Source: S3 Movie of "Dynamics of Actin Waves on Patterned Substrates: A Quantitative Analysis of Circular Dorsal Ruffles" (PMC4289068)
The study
The authors film circular dorsal ruffles (CDRs), actin-based ruffles of the upper cell membrane, on living mouse fibroblasts. They compare cells of natural, irregular shape with cells forced into disks by microcontact printing, and compare the dynamics with models of actin waves.

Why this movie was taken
It is one of four example movies (Fig. 1) of CDRs on cells of different size and natural shape. It is a single phase contrast view with no fluorescent marker; in a separate check, dark (minimum) intensity at CDRs coincided with the highest actin concentration. The cells are probably NIH 3T3 X2, a modified line in which more cells form CDRs, in serum-containing medium without added PDGF, at 37°C; the caption does not state the line. The printed clock runs from 0.0 to 12.2 min over 244 frames, so about 3 s per frame. Scale bar 25 µm.

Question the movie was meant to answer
Where on this cell do CDRs appear, if at all, and how do their position, shape and size change over time?

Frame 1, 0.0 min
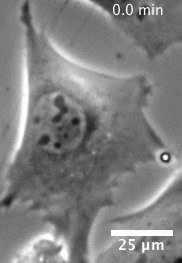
This fibroblast is spread between several adhesive corners, its concave edges held taut between them, probably by contractile actin under tension, and its nucleus with several dense nucleoli lies in the thicker part of the cell. Over the flatter cytoplasm around it, the dorsal membrane sits on a thin actin cortex, the layer that can build a circular dorsal ruffle (CDR). In fibroblasts generally, growth-factor signalling through PI3K and Rac drives Arp2/3-branched actin assembly that pushes the membrane up into a closed wall. The wall travels as a wave because polymerization continues at the front while inhibition and disassembly follow behind, and its closure can take up fluid and receptors. Serum is probably the stimulus here, since no PDGF was added. The movie asks where such waves start on a naturally shaped cell, and how its edges and nucleus limit them.

At the start no closed ring is evident. The lamella beside and below the nucleus is finely granular, with a few bright granules that are probably vesicles. One dark crescent hugs the nucleus on the side facing the broad lamella. It could be a short actin-rich ruffle, since CDRs appear dark in phase contrast, or simply dense perinuclear cytoplasm; movement will distinguish them.

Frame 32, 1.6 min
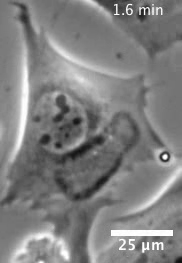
The fibroblast has launched two circular dorsal ruffles, and their actin waves are joining. The first starts as a faint dark patch in the lamella between the nucleus and the concave edge, unmistakable by 0.5 min. It then hollows into a ring and spreads to roughly 17 by 25 µm, its walls moving outward at several µm/min. Probably Arp2/3-driven assembly carries the front while actin disassembles behind it, leaving the centre pale; in fixed fibroblasts the interior of these ruffles is indeed depleted of filamentous actin (PMC5481797).

By 1.6 min one wall lies along the nuclear border and the opposite wall runs near the cell margin, so the ring has elongated between them. This suggests that both limit its spread.

A second site, visible from about 0.6 min nearer the right edge, also goes from spot to ring. Where the two meet, the facing walls are missing and the outer walls nearly connect. Colliding waves may annihilate in each other's refractory wake, or two actin-depleted interiors may simply merge. The perinuclear crescent stays put, which argues against a travelling ruffle, but it is starting to pale.

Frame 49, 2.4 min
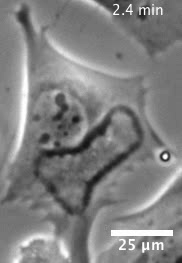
The two ruffles have fused into a single closed actin wave that now fills most of the lamella on this side of the nucleus. The nuclear-side and outer walls link up by about 1.7–1.9 min and no wall returns across the junction, as expected if the facing fronts annihilated or their interiors merged.

The merged front then spreads only where fresh cortex remains. Its ends advance roughly 6–8 µm, one beneath the nucleus and the other to the root of the tail, so the CDR is nearly 50 µm long. Across its width it stays near 14 µm: the nuclear-side wall is held along the nucleus, and the outer wall straightens and kinks where the margin turns into the tail. Thick perinuclear cytoplasm and the cell edge probably stall the wave, as CDRs elsewhere usually turn back near both (PMC5481797).

The fast-moving far wall fades near 2.0–2.1 min, then re-forms as a thin dark line, while the stalled walls stay darkest. Actin is probably sparser in the advancing front and accumulates where it stalls. The perinuclear crescent meanwhile fades almost to background as the wall rises beside it, so permanently dense cytoplasm is unlikely; it may have been a transient actin-rich patch, or the wall's halo may mask it.

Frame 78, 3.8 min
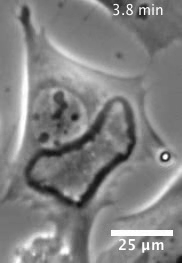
The actin wave is turning from expansion toward contraction, but not everywhere at once. Beside the nucleus, the end in the remaining lamella spreads another 4 µm or so until about 3.3 min, then stalls. The opposite end still creeps about 3 µm toward the upper margin. Meanwhile the wall facing the right edge draws inward by 2–3 µm, and the corner at the tail root, after edging slightly farther until about 3.1 min, withdraws by roughly 4 µm. Its retreat smooths out the kink there. The nuclear-side wall is almost still at first, but from about 3.4 min its middle and upper stretch shifts 1–2 µm closer to the nucleus.

The ring also thickens and darkens, most clearly at the once-thin far end as it slows, supporting the idea that actin accumulates where the front stalls. The ruffle is probably taller too. Reversal may mean that the cortical state outside now invades the actin-depleted interior, as bistable-front models propose (PMC5481797). Membrane tension could also contribute. Actomyosin pulling is less likely to be required, since blocking myosin II leaves CDR formation and speed largely unchanged in mouse fibroblasts (PMC3080874). The wall remains closed, with no sign yet that it is sealing over.

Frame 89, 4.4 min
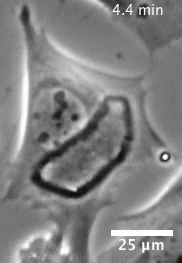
The actin wave is now retracting in earnest, and its shape decides where it does so. The outward-pointing corners give way fastest: the one at the tail root withdraws about 4 µm, roughly 7 µm/min. The shoulder beneath the nucleus, until now held at the nuclear border, pulls inward by a similar distance. The inward-curving wall along the nucleus does the opposite, advancing about 1–2 µm toward it and beginning to ride over its near margin, while the gently curved wall facing the cell edge barely moves. The bent ring therefore straightens into an elongated polygon. The nuclear border is thus not a fixed barrier to the dorsal wall.

Motion inward at corners and outward at the hollow suggests an effective line tension along the wall, perhaps from membrane tension. A reaction–diffusion front can also move according to its curvature, so shape alone cannot distinguish them.

The retreating lower wall thickens and darkens, consistent with actin being gathered into a denser, probably taller ridge, though its stronger phase halo exaggerates the contrast. The upper end stays thinner and almost stationary, so contraction is still uneven. The ruffle remains open.

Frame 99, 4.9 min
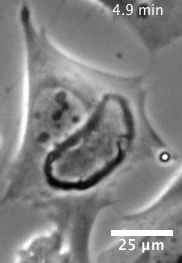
The actin wave is contracting mainly from its lower end, and the wall is beginning to lose its continuity. The end beneath the nucleus retracts about 5 µm in half a minute, close to 10 µm/min and faster than before. The tail-side corner withdraws about 3 µm, so both corners round into one smooth, very dark arc. This again fits a curvature-dependent pull or front retraction, with actin and membrane probably gathering into a dense ridge.

The upper half behaves differently: its right wall stays put or edges outward by about 1 µm, its tip narrows, and the nuclear-side wall there pales, probably as its actin thins or its fold lowers. That wall, nearly straight now, slows to less than 1 µm of further advance, but it and its halo already hide the near border of the nucleus, so the dorsal fold probably lies over the nucleus itself.

Where the two halves meet on the outer side, an existing kink opens from about 4.5 min into a step, with the lower wall's end bending inward past the upper wall. The segments may be uncoupling. Near the nucleus, the retracting wall gains double contours by 4.8 min, suggesting that surplus membrane is folding. The ruffle has not sealed.

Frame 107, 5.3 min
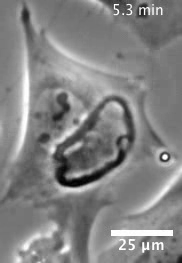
The actin wave keeps contracting from its lower end, and the wall there now buckles inward instead of shrinking as a smooth arc. The end beneath the nucleus withdraws about 4 µm, still near 10 µm/min. It flattens by about 5.2 min, then folds into a notch between the nuclear-side wall and a sharpened lower corner. Line tension alone would smooth such a corner, so the pull or actin turnover is probably uneven. Either the middle of this end is retracting faster than its flanks, or surplus membrane is crumpling as the perimeter shortens. The lower wall moves only about 1 µm and remains the darkest, probably most actin-rich, stretch.

The upper end hardly moves, but its nuclear-side wall darkens and its tip rounds, so the ruffle is not simply fading there. Farther down, the same wall creeps about 1 µm more over the nucleus, even though it is already straight, so line tension is not its only drive. Uncoupling at the step now looks unlikely: by about 5.1 min the two wall ends have joined around a small loop, roughly 3 µm across, probably a local membrane fold. The main ruffle remains open.

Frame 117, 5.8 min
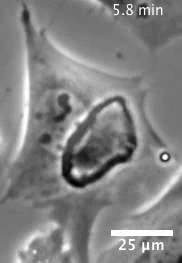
The actin wave has resolved the buckle at its lower end and keeps contracting there on its nuclear side, a little more slowly. The notch is still crumpled at 5.4 min, but its nuclear-side flank withdraws roughly 3 µm over the interval (6–7 µm/min) and merges with the lower corner into one smooth, dark arc from about 5.6 min. The corner catching up with the notch fits the effective line tension suggested earlier; the crumple was transient.

Elsewhere tension alone does not explain the shape. The lower wall bends inward by about 2 µm while its far end is drawn out into a corner toward the cell edge, and the upper tip sharpens as its nuclear-side wall thins. These points may be anchored to the cortex, or their actin may turn over more slowly. The small loop fades from 5.6 min and is absorbed into the new corner, as expected of a membrane fold.

Over the nucleus the wall reaches its farthest point, about 4 µm past its 3.8 min position, and hides the nearest nucleolus. The other nucleoli shift about 1 µm toward the ruffle, so the wall is not simply pushing the nucleus away; the nucleus may be drawn along by the cytoskeleton.

Cytoplasm enclosed near the lower end darkens steadily, perhaps from thickening or new actin assembly. The ruffle remains open.

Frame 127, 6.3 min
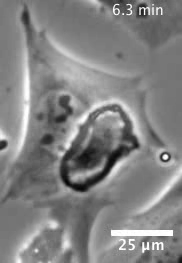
The actin wave has switched its contraction to the upper end, while the lower end has stopped shrinking. The upper tip, nearly stationary until now, blunts by about 6.0 min and withdraws roughly 3 µm in all (about 6 µm/min); the right wall beside it draws in by 1–2 µm. That the sharp tip gives way first again fits curvature-driven retraction, and argues against a permanent anchor there. The lower end instead bulges outward by 1–2 µm, so the ring is not simply tightening everywhere.

The corner facing the cell edge behaves differently, moving outward about 1 µm as the walls on either side bend inward. It becomes a dark spur enclosing a small pale pocket, probably membrane and actin left behind where the wall is locally held or turns over slowly. From about 6.2 min the retracting upper wall breaks into fine double contours, probably surplus membrane crumpling or trapping fluid as its perimeter shortens. The main ruffle remains open.

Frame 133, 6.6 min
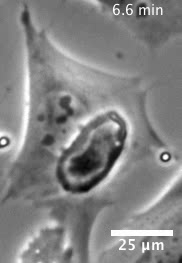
The actin wave sheds the spur facing the cell edge and rebuilds its wall across the base. The spur's flanks fade at about 6.4 min, leaving a pale gap and a dark remnant that stays in place and is nearly gone by 6.6 min. This supports the earlier idea of locally held material left behind; its actin probably disassembles, or the fold flattens, once it is cut off from the wave. The wall ends rejoin by about 6.5 min. A tiny bright point at the seam may be trapped fluid.

Freed of that corner, the ring relaxes into a smooth ellipse, as effective line tension would predict. The upper tip withdraws roughly 3 µm, near 10 µm/min and faster than before, and the right wall draws in by 2–3 µm. The lower end still edges about 1 µm outward on its nuclear side, so the ruffle also shifts toward that end.

The enclosed cytoplasm there darkens further, consistent with thickening or actin accumulation. The ruffle remains open.

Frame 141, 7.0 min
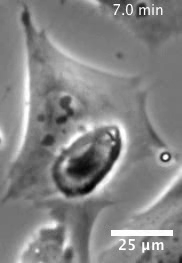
The actin wave now collapses fastest at its upper end, while its lower end keeps edging outward. The upper tip withdraws roughly 5 µm, above 10 µm/min and the fastest retraction of this end so far. The right wall beside it draws in by about 2 µm, while the lower end advances another 1–2 µm, so the ruffle both shortens and shifts. A uniform line tension would pull both ends in; local actin assembly at the lower end, or displaced membrane and cytoplasm, probably contributes.

The fast retraction also ends the smooth ellipse: the tip flattens and leaves a sharp corner facing the right edge. From about 6.7 min a dark band crosses the interior from the nuclear-side wall toward the bright point, and by 6.9 min a curved line cuts across that corner. These are probably membrane folds as the perimeter shortens, perhaps enclosing small fluid pockets, though phase contrast cannot show whether any has sealed. The nuclear-side wall near the tip stays paler, probably with less actin or a lower ridge. The main ruffle remains open.

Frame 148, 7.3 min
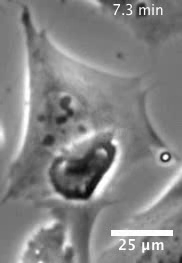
The actin wave pulls its wall out of the upper tip, leaving the old tip behind to flatten, while its nuclear-side margin pales without being cut off. The curved line across the tip lengthens at about 7.1 min and meets the dark interior band, so by 7.2 min they form an arch that ends roughly 5–7 µm inside the old tip. The curved line has travelled steadily inward since it appeared, so it is more than a passive fold: it is now the moving wall at this end. The old tip outside it pales and is nearly gone, probably because its actin disassembles before the raised membrane fully flattens. This resembles the earlier spur shedding, so the ruffle shrinks by cutting off territory as well as by retraction.

Along the nucleus the outcome differs. The strip outside the dark interior pales nearly to the tone of the surrounding cytoplasm, but its outer edge stays continuous and draws in only about 1–2 µm. Its actin or height probably falls; phase brightness in so thick a fold cannot separate these.

The right wall straightens and moves inward 2–3 µm, but the lower end still edges 1–2 µm outward and sharpens into a corner. Short dark teeth point inward from it, probably membrane folds or actin bundles. The arch encloses a shrinking pale pocket, perhaps remaining opening or trapped fluid; phase contrast cannot show whether it has sealed.

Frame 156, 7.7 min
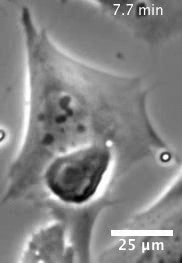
The contracting ruffle rounds up into a compact, almost uniformly dark body as it keeps pulling in at its upper end. The pale pocket under the arch shrinks and is lost by about 7.5–7.6 min, so the upper part has closed over or flattened; phase contrast cannot show whether fluid was taken up. The upper tip and adjoining right wall withdraw roughly 2–3 µm.

The pale strip facing the nucleus fills with progressively darker cytoplasm from 7.5 min, up to a now smooth edge about 4–5 µm outside the old notch floor. That outer edge was never lost; it draws in by a further 1–2 µm as the strip darkens. The strip therefore remained part of the ruffle, and its pallor was temporary: probably actin reassembles under still-raised membrane, or displaced cytoplasm and folds refill it. The lower end and the flank beside it still bulge 1–2 µm outward, and the corner rounds.

Inside, the teeth give way to a pale line parallel to the lower right wall, probably a membrane fold or narrow cleft. The bright point at the tip persists as the wall draws away, consistent with a small fluid pocket or vesicle.

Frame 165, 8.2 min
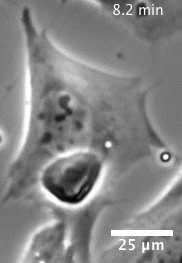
The contracting ruffle is rounding into a compact mound about 23 by 20 µm, and its retraction remains lopsided. The upper tip blunts by about 7.9 min and withdraws 3–4 µm overall (roughly 7 µm/min), drawing the adjoining right wall in by 2–3 µm. The nuclear-side margin retreats by only about 1 µm, while the flank facing away from the broad lamella bulges outward by about 1 µm, so the mound shifts as well as shrinks. Its smoother, convex outline fits effective line tension, but the outward bulge again suggests displaced cytoplasm and membrane or local actin assembly.

Inside the lower right wall, a second thin pale line appears beside the earlier cleft from about 7.9 min, so the wall now looks layered. Surplus membrane is probably stacking into parallel folds as the perimeter shortens, with fluid perhaps caught between them. The inner pale arc on the nuclear side blurs as that margin becomes smooth. The bright point stays almost in place as the wall leaves it 3–4 µm behind, so it is now separate from the ruffle, probably a vesicle or trapped fluid.

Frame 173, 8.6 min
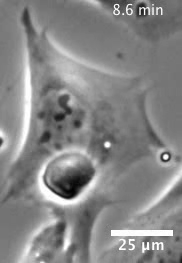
The contracting ruffle is tightening into a smoother mound of about 21 by 19 µm, and its lower end has finally stopped advancing. The wall facing the right edge withdraws roughly 3 µm (about 7 µm/min) and the lowest point retreats nearly 2 µm, while the far flank stays put and the nuclear-side margin rounds. The earlier shift toward the lower end has therefore given way to shrinkage, still lopsided, as if whatever pushed that end outward has weakened.

The paired pale clefts inside the lower right wall fade by about 8.4 min into one dark mass, probably because the folds press together or flatten. A similar thin line then opens along the opposite lower flank, so surplus membrane may be folding there instead. Meanwhile the interior brightens toward the nucleus as the lower right stays dark. Actin may be thinning on the nuclear side, or the mound may be doming over trapped fluid; phase brightness in so thick a structure cannot decide, nor show whether it has sealed.

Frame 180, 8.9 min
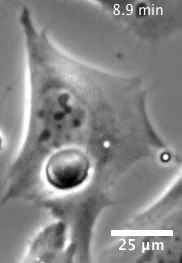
The contracting ruffle pulls its last corner in and becomes an almost round mound of about 17 by 16 µm, losing roughly a quarter of its projected area in about 20 s. The lower point, slow to retreat before, now leads: it withdraws about 4 µm (above 10 µm/min), while the right wall comes in by 2–3 µm, the opposite flank by 1–2 µm, and the nuclear-side margin shifts about 1 µm toward the nucleus. The sharpest point giving way fastest again fits an effective line tension, though curvature-dependent actin turnover could do the same.

Inside, the folds and clefts blur into smooth shading by about 8.8 min, so surplus membrane is probably being pulled taut over a dome. That makes trapped fluid more plausible, but the shading is partly a phase effect of a thick, lens-like body and cannot prove sealing. From about 8.9 min a bright point emerges at the right margin, probably another small fluid pocket or vesicle left by the retreating wall.

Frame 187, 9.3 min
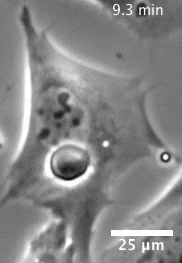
The contracting ruffle keeps shrinking, but it now draws toward the nucleus instead of closing around its own centre. Its far side leads, withdrawing about 3–4 µm (near 10 µm/min), and the flank away from the lamella comes in by 1–2 µm. The lamella side hardly moves, and the nuclear-side margin advances another 1–2 µm. The mound, now about 15.5 by 14.5 µm, has lost roughly a fifth of its projected area, less than in the previous interval. Surface tension alone would not move it, so an uneven pull or uneven actin turnover probably adds to it.

The dark pool inside fades to a more even grey within a thin, sharp rim. Enclosed actin may be disassembling, or the body may be rounding into a taller dome over fluid; sealing remains unproven. The vacated cytoplasm returns to ordinary lamella tone with a few faint streaks, as expected once the wave's actin clears. The bright point at the lamella-side margin stays almost in place.

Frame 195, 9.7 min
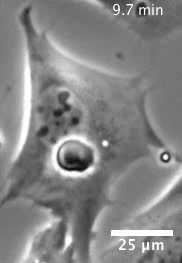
The ruffle mound keeps drawing toward the nucleus, and now also toward the lamella, so it travels across the cell while shrinking only modestly. Its far side withdraws about 3.5 µm and the flank away from the lamella 2–3 µm, while the opposite margins advance by about 1–2 µm. It now measures roughly 14.5 by 13 µm, its centre having moved about 3 µm at near 8 µm/min. Symmetric tension cannot move it; probably actin turns over or pulls unevenly around its base. The nearest nucleoli shift up to about 1 µm away from it. They have been moving this way since about 7.4 min, when the ruffle's nuclear-side margin was itself still retreating, so pressure from the mound cannot be the whole cause; the cytoskeleton may be returning the nucleus.

The enclosed dark pool condenses again from 9.4 min, so its earlier fading was not steady actin loss. A pale cleft separates it from the far rim, which dents by 9.7 min: surplus membrane is probably folding again as the perimeter shortens. The bright point at the margin becomes lost in the surrounding halo, so its fate is unclear. Sealing remains unproven.

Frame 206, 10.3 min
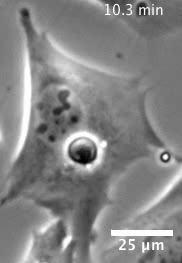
The ruffle mound shrinks faster again and becomes nearly round while still drifting toward the nucleus and lamella. It falls to about 11.5 by 11 µm, losing roughly a third of its projected area. The flank away from the lamella leads, withdrawing 4–5 µm, and the far side comes in by about 3 µm, while the opposite margins advance only about 1 µm each. The centre moves about 3.5 µm (6–7 µm/min). Rounding fits effective line or surface tension, but the drift still needs an uneven pull or uneven actin turnover at its base.

The far rim's dent gives way to a point around 9.9–10.1 min, which then rounds off. A pale spot appears inside the dark pool and fades, probably a transient fold or fluid pocket. As that side retreats, small bright beads appear at its edge and faint granules in the vacated cytoplasm, perhaps vesicles or membrane remnants. The bright point beside the lamella margin was not lost: it persists nearly in place, now touching the mound's halo. Sealing remains unproven.

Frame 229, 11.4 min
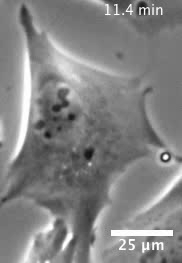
The circular dorsal ruffle finishes its collapse, shrinking from about 11 µm across to a dark remnant of roughly 4 by 5 µm. Most of this happens by 10.8 min, when the flank away from the lamella withdraws 4–5 µm (near 9 µm/min). The nuclear-side wall also retreats, so the drift toward the nucleus has ended, though the ruffle still closes toward the lamella. The nucleoli keep shifting another 1.5–2 µm away without rebounding, although the mound is now withdrawing from them, which again argues against pressure from the mound as the cause.

The dome flattens as its halo fades. Its bright interior narrows to a crescent by 11.0 min and then disappears, leaving no large pale vacuole, so this closure probably did not seal one big macropinosome. Fluid may have been squeezed out or divided among small vesicles, like the bead below the remnant. The lamella-side bright point is lost by 10.8 min. The remnant is probably compacted actin and folded membrane.

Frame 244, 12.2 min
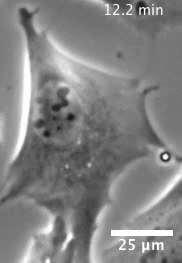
The circular dorsal ruffle disappears completely: its dark remnant pales by 11.5 min and blends into granular cytoplasm by about 11.7–11.8 min, fading almost in place. Loss of contrast without further travel suggests that the compacted actin disassembles and the folded membrane flattens, rather than the wave moving on. The ruffle has therefore lasted about 11 min from its first clear patch.

The bright bead beside it stays almost in place, and a second granule a few µm away brightens by 12.0 min. These may be small vesicles, perhaps macropinosomes, but without a membrane or fluid marker they could be pre-existing organelles. No large vacuole appears, which agrees with the earlier reading.

No new ring starts, so the cortex may still be refractory or lack sufficient stimulus. The cell edge stays active, however: from 11.7 min the upper tip grows a short lateral spike, and the right-hand corner lengthens by about 3 µm a thin projection that had begun to form during the collapse, by about 11.1 min. The cell has thus not lost its general ability to protrude.

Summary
This spread fibroblast ran one complete cycle of circular dorsal ruffling, in which a travelling actin wave raised a closed wall of dorsal membrane. Such waves are known to be driven by Rac- and Arp2/3-dependent polymerization; here only phase contrast reports them. The first ruffle was clear by 0.5 min and a second appeared at about 0.6 min. They lost their facing walls on contact and fused by about 1.9 min, as expected of waves annihilating in a refractory wake or of actin-depleted interiors merging (bistable fronts, PMC5481797). The merged front filled the lamella beside the nucleus, reaching nearly 50 µm long, then stalled and reversed between about 3 and 4 min. Outward-curving corners usually retracted fastest, at 6–10 µm/min, while the hollow wall along the nucleus advanced 4–5 µm over it (3.4–5.5 min). This suggests effective line tension or curvature-dependent actin turnover. The wall buckled, shed a spur (6.4–6.6 min) and left its upper tip behind (7.1–7.3 min). It then rounded into a mound about 17 µm across (8.9 min), drifted, collapsed to a remnant (11.4 min) and vanished by about 11.8 min.

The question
This movie answers the question clearly for this cell. CDRs arise at two sites in the lamella between the nucleus and the cell margin, by 0.3–0.6 min, and become one. Its position and shape at first follow the cell: at its greatest extent (2.4–3.3 min) it is a bent band between nucleus and edge, about 14 µm wide at 2.4 min. It is an angular, asymmetric ring at 4.9 min, its wall then overlapping the near margin of the nucleus, a shorter ellipse-like ring at 7.0 min, a nearly round mound at 8.9 min, and absent at 12.2 min. The movie only partly explains why: the nucleus slowed the wave without being a firm barrier, confinement is inferred from one cell, and actin density, wall height and sealing are not measured.

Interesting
1. The contracting ruffle leaves territory behind at a spur and at its tip, and re-forms its wall farther inside (6.6, 7.3 min). Local anchoring or slower actin turnover could cause this. I am confident of the shedding at these two points, not the cause. Image LifeAct with a membrane marker, and inhibit Arp2/3 or myosin II during contraction; published work finds CDRs largely independent of myosin II (PMC3080874).

2. The mound drifts as it shrinks (8.9–10.3 min) and leaves no large vacuole, only small bright granules and one bright body that separates from the ruffle after about 7.2 min and is lost by 10.8 min. Another cell of the same study ends with bright vesicles that persist for minutes. Uneven actin turnover or pulling could steer the mound, and fluid may escape or enter small vesicles. I am confident of the drift, unsure about fluid. Add fluorescent dextran and image in 3D.

3. The nucleoli move with the cycle: about 2–3 µm toward the ruffle between 4.9 and 7.3 min, then roughly 4–8 µm away by 12.2 min, with their pattern turning by about 15–20° overall. The cytoskeleton may be moving the nucleus. The outward shift begins while the nuclear-side margin is still retreating, so pressure from the mound is not enough. The shifts are clear; any link to the CDR is tentative. Track labelled nuclei in cells with and without CDRs, and disrupt LINC complexes.

